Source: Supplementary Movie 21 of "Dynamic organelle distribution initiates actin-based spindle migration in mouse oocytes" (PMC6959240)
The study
The authors study how the meiosis-I spindle of mouse oocytes is positioned, and what the actin nucleator FMN2, the endoplasmic reticulum (ER) and mitochondria have to do with it. They use live imaging, a mathematical model and light-controlled protein recruitment.

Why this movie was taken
It is a control for the optogenetic experiment. A live oocyte expresses miLID-EYFP-Sec61β, an ER membrane protein that also lies around the spindle (left panel, yellow), and mCherry-mSSPB R73Q without the actin-nucleating half of FMN2 (middle panel, red). 488 nm light on a selected region makes miLID bind mSSPB, so that mCherry should be recruited to the ER at one spindle pole. The right panel is transmitted light, with magenta arrows that the paper does not explain. The text cites two control movies (20 and 21) without saying how they differ; which pole was lit here is not stated. Frames are 20 s apart; the clock (h:min:s) runs from 00:00:00 to 01:57:00. There is no scale bar; the paper gives an oocyte radius of about 35 µm.

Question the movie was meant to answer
When mCherry alone is recruited to one side, does the spindle change position, and if so when and in which direction relative to the lit side?

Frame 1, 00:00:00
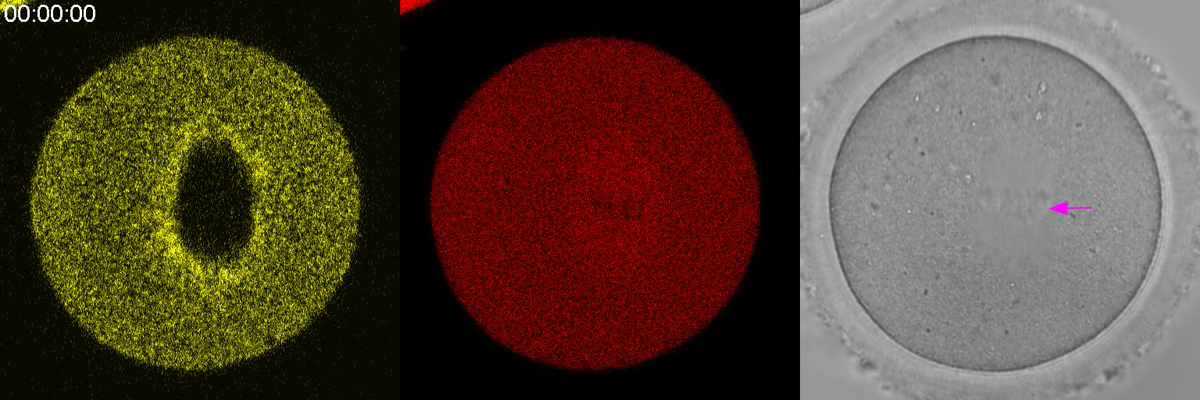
A mouse oocyte in meiosis I has to bring its spindle from near the cell centre to the cortex, so that it can shed half its chromosomes into a small polar body and keep most of the cytoplasm. From other work, this migration, usually led by one pole, takes hours and needs actin nucleated by FMN2, which associates with ER around the spindle. Here miLID on ER membrane can capture mCherry-mSSPB under blue light, but the mCherry protein lacks FMN2's actin-nucleating half. The control therefore asks whether illumination and recruitment alone move the spindle.

The oocyte appears to be in metaphase or late prometaphase: its chromosomes lie in a row across the spindle equator, beside the arrow. The spindle excludes ER, leaving an oval about 25 by 16 µm (scaled from the stated oocyte radius), with Sec61β denser around it, especially along one flank and near one pole. The poles are roughly 22 and 24 µm from the cortex, so the spindle is nearly centred along its own axis, though about 4 µm off centre sideways. mCherry is still soluble and enters the spindle, where it is about 14% brighter than in the cytoplasm, probably because no membrane takes up space there; only the chromosomes exclude it. With no enrichment at either pole, recruitment is not yet visible, and this is the baseline for any movement.

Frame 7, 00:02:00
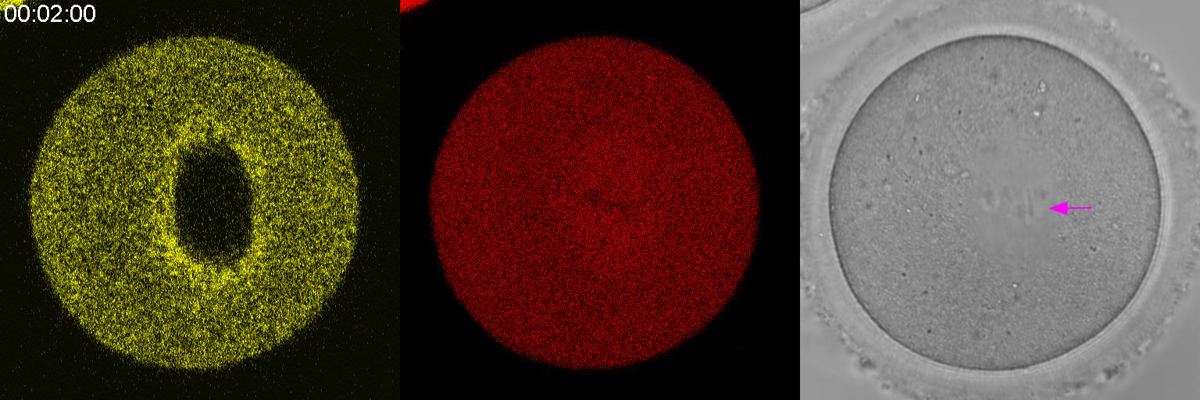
The spindle holds its position over these two minutes, with its chromosomes still gathered at the equator and the ER-free oval keeping its size and distance from the cortex. That is not yet evidence for or against migration: movement that takes hours would cover only a fraction of a micrometre in this time.

The ER around the spindle is more restless. Sec61β-rich patches along the flanks and poles change from one frame to the next, and one pole's outline alternates between tapered and blunt. This is probably ER membrane shifting locally, plus image noise, with no sustained build-up on one side.

mCherry-mSSPB still fills both cytoplasm and spindle. Had miLID captured much of it, mCherry would copy the ER pattern and leave the spindle dark. So there is no detectable binding at either pole, nor across the cell from the imaging light. Either local illumination has not begun, or the captured fraction is hidden by the large soluble pool.

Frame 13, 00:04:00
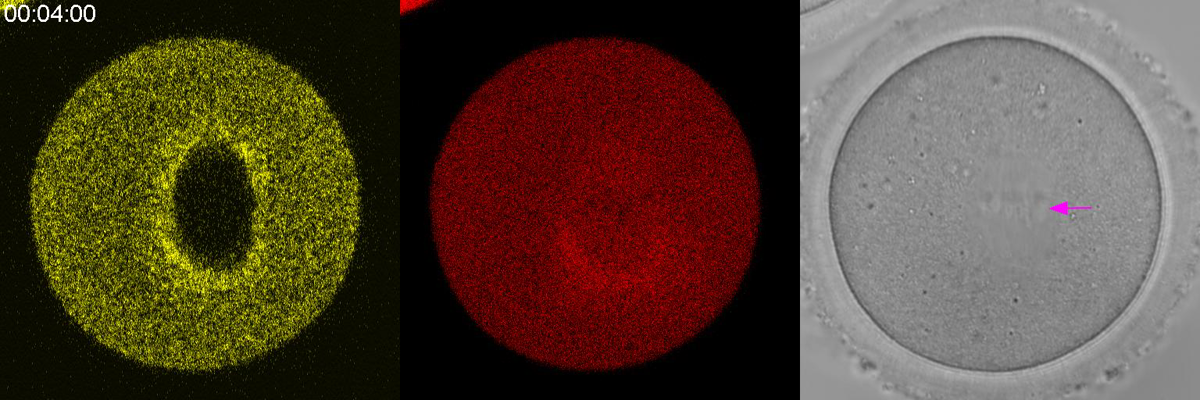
Blue light is now capturing mCherry-mSSPB on the ER at one spindle pole, which identifies the lit side. mCherry is still diffuse at 00:03:00, but by 00:03:20 it forms a faint crescent capping that pole and running up its flanks, strongest on the flank with dense Sec61β. The crescent stays through 00:04:00. Sec61β also surrounds the opposite pole, yet no mCherry gathers there, and Sec61β shows no matching rise at the lit pole. So this is local binding, not ER build-up.

In other work, light exposes miLID's hidden binding site within seconds, and soluble mSSPB diffuses in and binds reversibly. That fits a cap appearing within one 20-second step while plenty of mCherry remains free in cytoplasm and spindle.

The chromosomes stay at the equator, and the spindle shows no displacement beyond its earlier jitter. Less than a minute of recruitment is too short to judge migration, but the test has effectively started.

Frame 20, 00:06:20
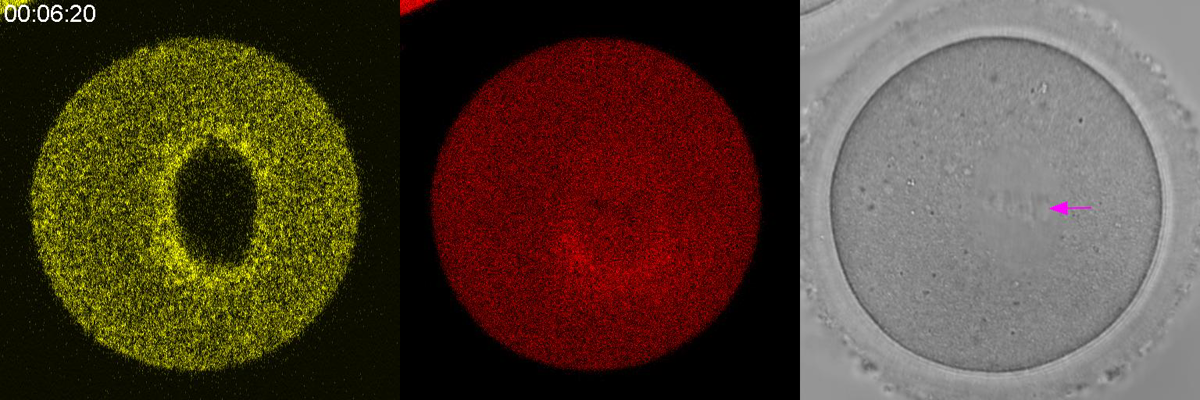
The ER at the lit pole keeps its captured mCherry-mSSPB and probably gains a little more. The crescent from 00:04:00 persists through every frame and becomes somewhat clearer by 00:06:20, strongest where the pole meets the flank with dense Sec61β. It does not reach the opposite pole, although ER lies there too. In other work, unlit iLID-type proteins revert within tens of seconds to minutes, so a lasting cap suggests repeated illumination. Its confinement probably means that lit Sec61β reverts before it can spread far along the ER. The soluble pool still fills the spindle, leaving only the chromosomes dark, so capture remains partial.

Three minutes of binding produces no clear spindle displacement. The chromosomes stay at the equator, and the midpoint of the ER-free oval stays within about half a micrometre of its 00:04:00 position, with no shift away from the lit pole. This excludes only a rapid response; slow migration would still be hard to detect.

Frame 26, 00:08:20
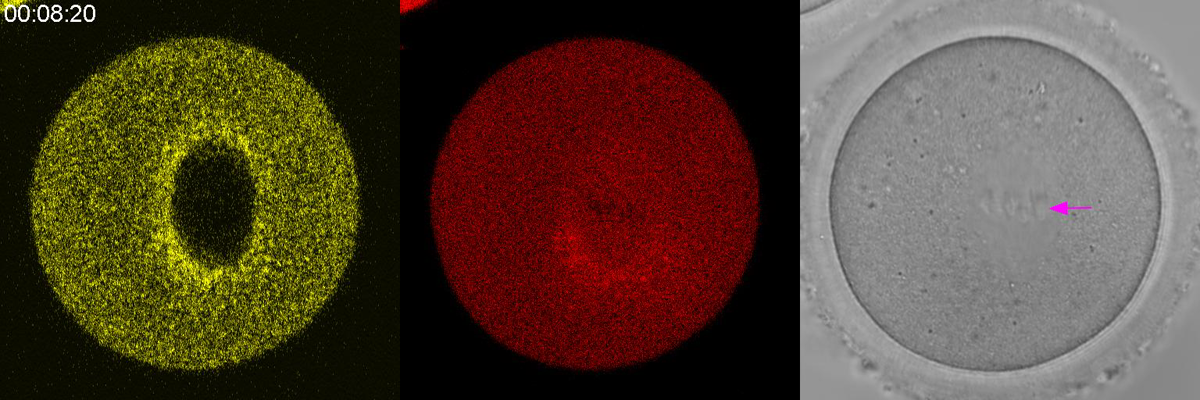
The lit pole's ER appears to have reached a steady level of mCherry capture. The crescent persists throughout and flickers in sharpness, but shows no lasting gain or spread to the opposite pole. This probably reflects a balance between repeated photoactivation and dark reversion of miLID, with mSSPB continually binding and releasing. In other work, the R73Q variant binds only at around micromolar strength in light and far more weakly in the dark, which fits both the clean unlit ER and the large pool still free in the spindle. Sec61β patches around the lit pole vary between frames but do not build up convincingly.

Five minutes after recruitment began, the spindle still has not moved measurably toward or away from the lit pole: both ends of the ER-free oval stay within their usual edge jitter. The chromosomes remain at the equator; individual ones look clearer by 00:08:20, probably through small movements or refocusing, with no sign of anaphase. Slow migration remains untested.

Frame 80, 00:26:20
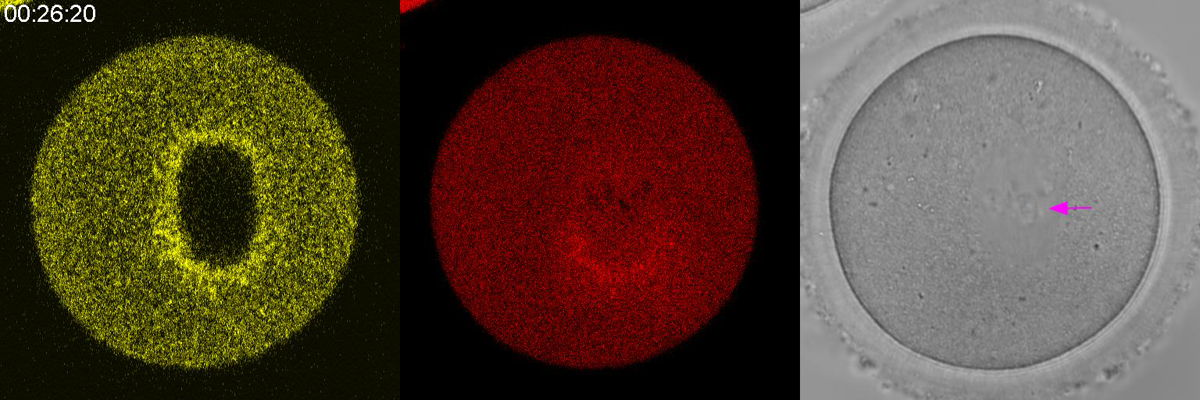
The spindle is still holding its position after 23 minutes of local mCherry recruitment. Both ends of the ER-free oval lie within about 1 µm of where they were at 00:08:20, with no drift toward or away from the lit pole. Control oocytes in other work moved their spindles at about 0.2 µm/min (PMC3128265); even half that pace, sustained since 00:08:20, would have given about 2 µm. So capturing mCherry without actin nucleation has produced no detectable push so far, though natural migration may simply not have begun.

The mCherry cap fluctuates but remains at the same pole, which fits continued cycles of photoactivation and reversion.

ER membrane is gathering around the spindle at both ends. Sec61β next to the lit pole has risen from about 1.3 to 1.5 times the level in distant cytoplasm, and next to the unlit pole from about 1.2 to 1.4, so this is not a response of the lit side alone. The oval is also about 1 µm narrower and its unlit pole is often blunter, which fits ER closing in or spindle remodelling, although a small focus change could contribute. One chromosome at the end of the row now sits off the equator toward the unlit pole, perhaps from oscillation or plate tilt; no two separating sets are visible.

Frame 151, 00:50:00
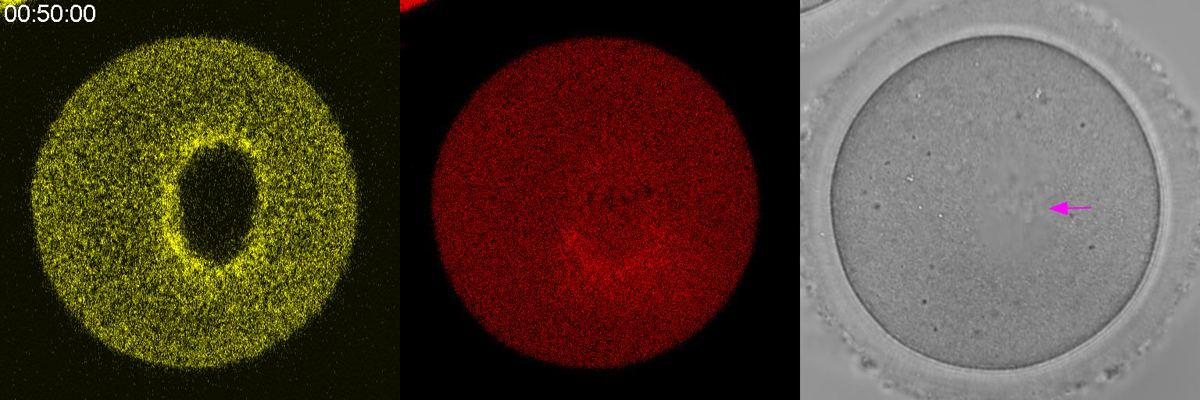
The spindle remains parked near the cell centre after nearly 47 minutes of mCherry capture at one pole, but it has swung slightly in place. Between about 00:30 and 00:43 the long axis of the ER-free oval turned by about 10° in the image plane, while its midpoint stayed within about 1 µm of its 00:26:20 position and neither pole advanced toward the cortex. Small rocking with no net travel shows that the spindle is free to move yet feels no sustained one-sided force. Migration at 0.1 µm/min would have covered more than 4 µm since recruitment began, so the case is now stronger that light and mCherry binding, without added actin nucleation, do not push the spindle. The oocyte may still be before its natural migration.

The mCherry cap stays at the lit pole. It varies between a thin arc and a more diffuse patch, with no spread to the opposite pole, so capture persists without lasting growth.

The chromosomes form a fairly compact row at the equator, with one at the end of the row offset toward the unlit pole. The row lies about 1 µm farther toward that pole than in the first minutes of recruitment, close to what can be resolved. They have not separated into two sets.

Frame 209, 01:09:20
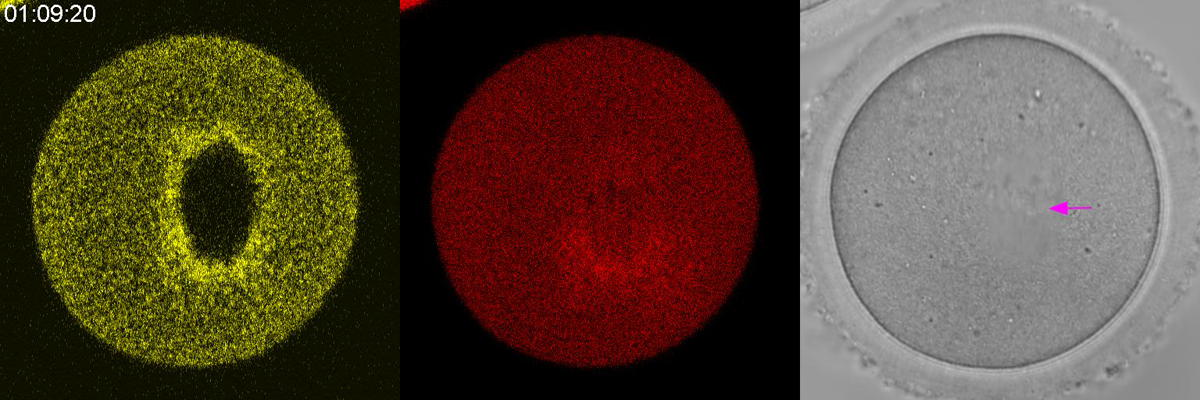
The oocyte is still in metaphase, with its chromosomes in one row across the spindle and the spindle near the cell centre. In the minute before and after 01:09:20 the row is plain, and each mCherry-excluding bar is elongated along the spindle axis. That is the shape of bivalents stretched between the two poles, so it needs no loss of cohesion. The row has crept about 1 µm toward the unlit pole since 00:50:00.

The ER-free oval has shortened by about 1 µm since 00:50:00, to about 23 µm, mostly because its lit end has drawn in. Its midpoint remains within about 1 µm of the earlier position. Steady migration at 0.1 µm/min would have covered over 6 µm in 66 minutes of recruitment, so captured mCherry still gives no clear push either way.

The mCherry cap stays at the lit pole, often as a broad patch. Sec61β is becoming denser there, about 1.65 times distant cytoplasm against 1.5 at 00:50:00, while the unlit pole stays near 1.45. ER may be gathering on that side, though this ratio has fluctuated before.

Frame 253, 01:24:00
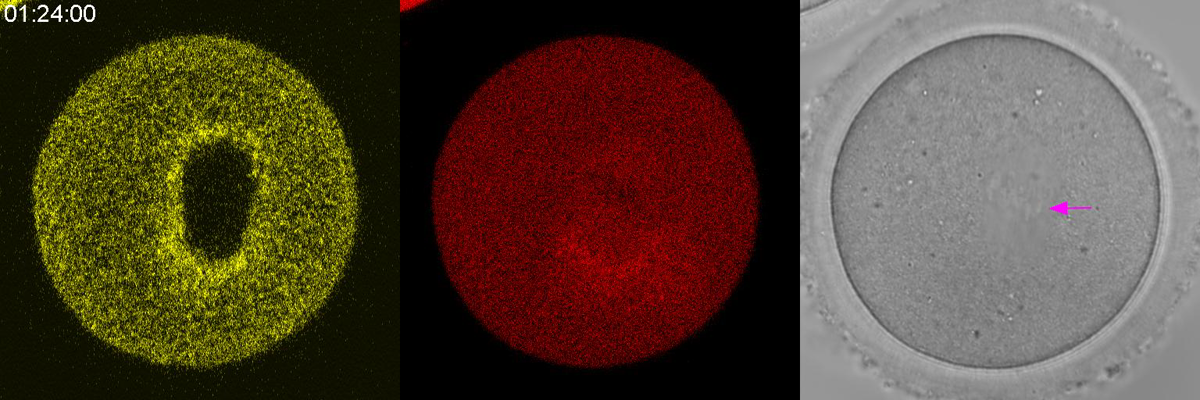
The chromosomes have begun to move away from the lit pole while the ER boundary has not yet followed. From about 01:17 the row shifts some 2 µm toward the unlit end, and it also tilts, with one side of the row leading and the other still near the equator. The tilt goes with another few degrees of swing of the oval's long axis. The chromosomes now lie 2–3 µm from the midpoint of the oval, so this is either the first step of spindle migration, with ER slow to fill in behind, or a shift and tilt of the plate inside a stationary spindle. They remain one cluster, so anaphase has not begun.

Both ends of the ER-free oval are still within about 1 µm of their 01:09:20 positions. After about 80 minutes of recruitment the movement is therefore small and late, which argues against a direct push from mCherry binding.

The mCherry cap remains at the lit pole, fainter at 01:24:00 but within its usual flicker. Sec61β still surrounds both poles and stays somewhat denser at the lit one, by about 10–20%, without a steady rise.

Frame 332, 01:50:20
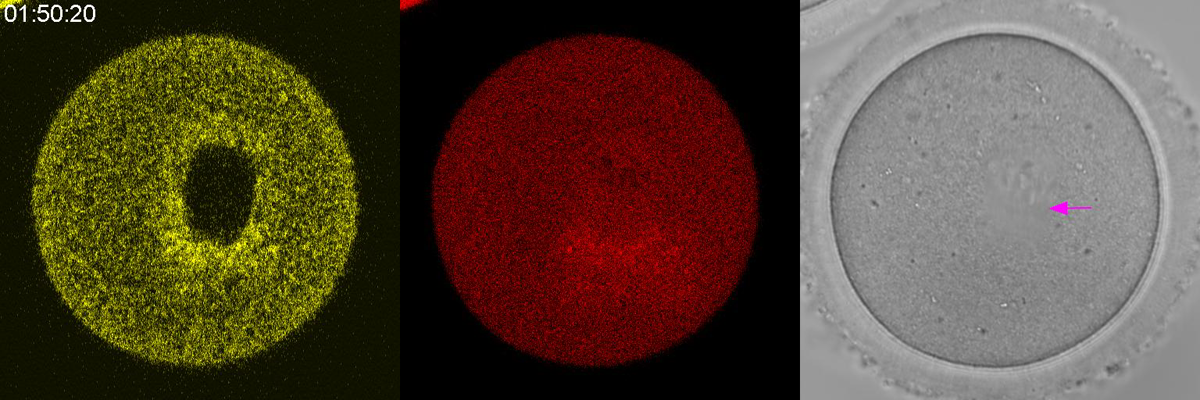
The chromosomes are travelling away from the lit pole, and the ER on that side has advanced behind them. Since 01:24:00 the chromosome row has moved about 3 µm farther toward the unlit end, at roughly 0.1 µm/min, and now lies about 6 µm from where it began. The lit end of the ER-free oval has drawn in by about 3.5 µm, nearly all between 01:25 and 01:36 and then pausing. Both speeds are within reach of natural migration, about 0.2 µm/min in control oocytes in other work (PMC3128265).

The unlit end has not advanced, so the oval has shortened by about 4 µm and its midpoint has shifted only 1–2 µm. The distance from chromosomes to the lit end has kept its length, whereas that to the unlit end has shrunk from about 9 to 6 µm. A spindle moving as a unit with its leading half tilting out of the optical plane would look like this; chromosomes moving off the equator, or ER closing over that pole, are alternatives. The chromosomes remain one loose cluster.

Sec61β is now about 1.6 times distant cytoplasm behind the chromosomes and 1.3 times ahead of them. mCherry remains on the lit side as a broader patch, because ER fills more of a fixed illuminated area.

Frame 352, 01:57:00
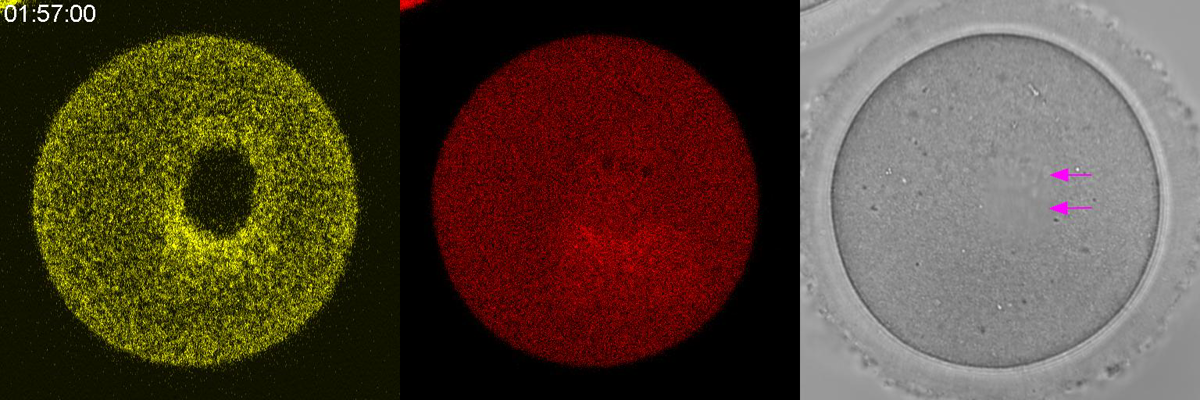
The oocyte ends the movie without anaphase or a polar body, but its chromosomes now lie well away from the lit side. They were beside the lower arrow at the start and are now about 7 µm farther toward the unlit end, near the newly added arrow, which probably marks the end position. They moved about 1 µm in these last minutes, continuing the earlier drift.

The ER-free oval is still about 20 µm long. Its lit end has drawn in by another micrometre, and its unlit end has edged about 1 µm outward in the last three minutes, which only returns it to where it began. Pole-led advance toward the cortex is therefore not shown. Fewer chromosomes are in focus, about four against six or seven at 01:48, so the plate, and probably the spindle, is tilting or slipping out of the optical plane. That would explain chromosomes lying only 5–6 µm from the unlit end. Without a microtubule marker I cannot separate this from chromosomes sitting off-centre in the spindle.

mCherry capture persists, so the control ends with a late, incomplete displacement away from the lit side. Natural migration could explain it, and one oocyte cannot establish that light set its direction.

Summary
The mouse oocyte must move its meiosis-I spindle to the cortex before shedding a small polar body. From other work, actin nucleated by FMN2 drives this. Here, lit miLID on ER membrane captures mCherry lacking FMN2's nucleating half. An mCherry cap forms on the ER at one pole within one 20-second step, at 00:03:20, and persists to the end. It is probably maintained by repeated photoactivation, and a large soluble pool stays free.

For over an hour the spindle stays near the cell centre. ER gathers at both poles by 00:26:20, the spindle axis swings by about 10°, the chromosomes creep 1–2 µm toward the unlit end and the lit-side ER edge draws in by about 1 µm. From about 01:17 the chromosomes move faster, tilting as they go, and from about 01:25 the ER front at the lit pole follows, advancing about 4.5 µm by 01:57:00 in steps with a pause around 01:36–01:46. The chromosomes finish about 7 µm from their start. The ER-free region shortens from about 25 to 20 µm, and its unlit end makes no net approach to the cortex. Neither anaphase nor a polar body appears.

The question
With mCherry alone recruited, the chromosomes, and probably the spindle, shift away from the lit side. Clear movement begins about 75 minutes after recruitment, runs at roughly 0.1 µm/min, and is unfinished after 40 minutes. There is no prompt response. The other control, Supplementary Movie 20, shows the opposite direction: mCherry gathers at one pole and the whole ER-free region moves about 5.5 µm toward that lit side over two hours. Two controls moving opposite ways argue that mCherry capture does not set a consistent direction and that both show natural migration, but two oocytes cannot exclude a bias. In this movie, without a microtubule marker, spindle translation cannot be separated from tilt or shortening.

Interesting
1. The two halves of the spindle region change unequally. The chromosomes keep their distance of 11–14 µm from the lit end, but their distance from the unlit end falls from about 13 to 5–6 µm, and fewer chromosomes are in focus at the end. In Movie 20 both ends move together at constant length. So here the leading half may be tilting out of plane; displaced chromosomes or ER closing over the pole are alternatives. I am confident of the offset, not its cause. Three-dimensional imaging with tubulin, pole and chromosome markers would decide.

2. Sec61β becomes denser behind the moving chromosomes: the lit-to-unlit ratio is near 1.0 at the start and about 1.25 at the end, and it has already touched 1.17 at 01:09, before clear movement. In Movie 20 the denser side is also the rear, which there is the unlit side (about 1.25), though already 1.16 at the start. The asymmetry therefore follows direction of travel rather than light. ER at the rear could organise pushing by endogenous FMN2, or merely fill vacated space. Confidence is moderate. Measure ER density against movement onset in unlit oocytes, with and without FMN2.

3. Movement has two phases: an hour of slow creep, about 0.02 µm/min at the lit-side ER edge, then about 0.1 µm/min, with the chromosomes starting several minutes before the ER edge. This may mark a cell-cycle or actin switch starting migration. The rate change is clear; the lead of the chromosomes is less so, because the row tilts at the same time, and the cause is a guess. Image F-actin, and vary illumination start time: a natural switch should keep its own schedule.

